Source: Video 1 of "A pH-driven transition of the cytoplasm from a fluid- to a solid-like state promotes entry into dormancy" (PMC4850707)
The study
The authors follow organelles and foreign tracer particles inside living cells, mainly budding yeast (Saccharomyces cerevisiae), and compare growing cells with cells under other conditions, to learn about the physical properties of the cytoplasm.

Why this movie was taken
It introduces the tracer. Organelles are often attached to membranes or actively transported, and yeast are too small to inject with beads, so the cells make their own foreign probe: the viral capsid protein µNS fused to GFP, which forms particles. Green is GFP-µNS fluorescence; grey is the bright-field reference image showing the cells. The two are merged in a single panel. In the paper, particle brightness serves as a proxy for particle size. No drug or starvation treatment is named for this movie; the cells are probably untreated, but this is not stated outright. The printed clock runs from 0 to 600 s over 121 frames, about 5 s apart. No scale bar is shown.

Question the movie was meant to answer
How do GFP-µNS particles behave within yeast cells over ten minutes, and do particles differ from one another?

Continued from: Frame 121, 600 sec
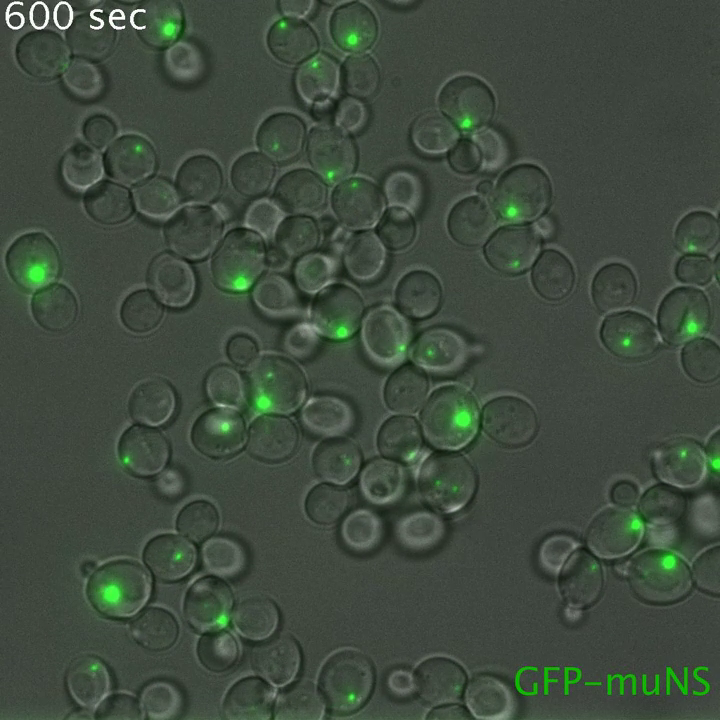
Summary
These yeast cells carry self-assembled GFP-µNS particles, foreign objects with no known yeast motor, whose movement should report how freely the cytoplasm lets them pass. The particles are already assembled at 0 s and vary greatly in brightness; many cells have one dominant focus. Between 0 and 100 s, small foci roam within stationary cells, while most of the brightest bodies hover, although the one in a large budded cell has moved far by 50 s. From 100 to 280 s, steps remain uncoordinated and often reverse, and a focus passes from a small cell into its larger neighbour. From 280 to 445 s, a few bright bodies shift after long pauses. The oval cell's particle fades and brightens repeatedly from about 345 s, probably leaving and re-entering focus. By 600 s, even a very bright body in the isolated pair has moved inward. A crowded, metabolically stirred cytoplasm with local obstacles probably explains this, but neither crowding, stirring nor obstacles are seen directly.

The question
Partly answered. GFP-µNS particles move irregularly and mostly without sustained direction, and they differ clearly in brightness (0 s) and mobility. Some very bright bodies stay close to their starting places while smaller foci cross much of their cells. Across about thirty tracked particles, five-second steps fall with brightness (rank correlation roughly −0.5 to −0.6), so brightness predicts mobility only loosely: several bright bodies relocate, and some dimmer ones stay put. The movie therefore suggests size-dependent hindrance without proving it. Brightness is an imperfect size proxy, because the brightest bodies are saturated and others leave focus; the dimming after the first frame is a single step, not continuing bleaching. No comparison condition is shown, and the movie cannot distinguish thermal from metabolic driving.

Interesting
First, a focus leaves the interior of a small cell, reaches its junction by 20 s, stays there until about 165 s, and from about 180 s roams the larger neighbour for the rest of the movie. This could be passage through an open bud neck, from bud to mother. I am fairly confident, but overlap in projection remains possible. Z-stacks with a septin marker, or photobleaching across the junction, would test it.

Second, a very bright body drifts about 40% of its cell's length in much the same direction, mostly between 270 and 510 s. A shifting vacuole or nucleus might carry it, although a random walk can look similar. The drift is clear; its cause is not. Organelle markers, three-dimensional tracking and actin or microtubule disruption would help.

Third, in the budded cell next to that drifting body, a very bright body at the edge is the stillest particle tracked: it ends only about a tenth of a cell width from its start, and its steps are less than half those of any other, while equally bright bodies elsewhere move. Size alone does not explain this. It may be trapped between organelle and cortex, or stuck to a membrane; in mammalian cells full-length µNS attaches to endoplasmic reticulum [PMC6466366]. Both are guesses; vacuole and ER imaging with tracking could test them.

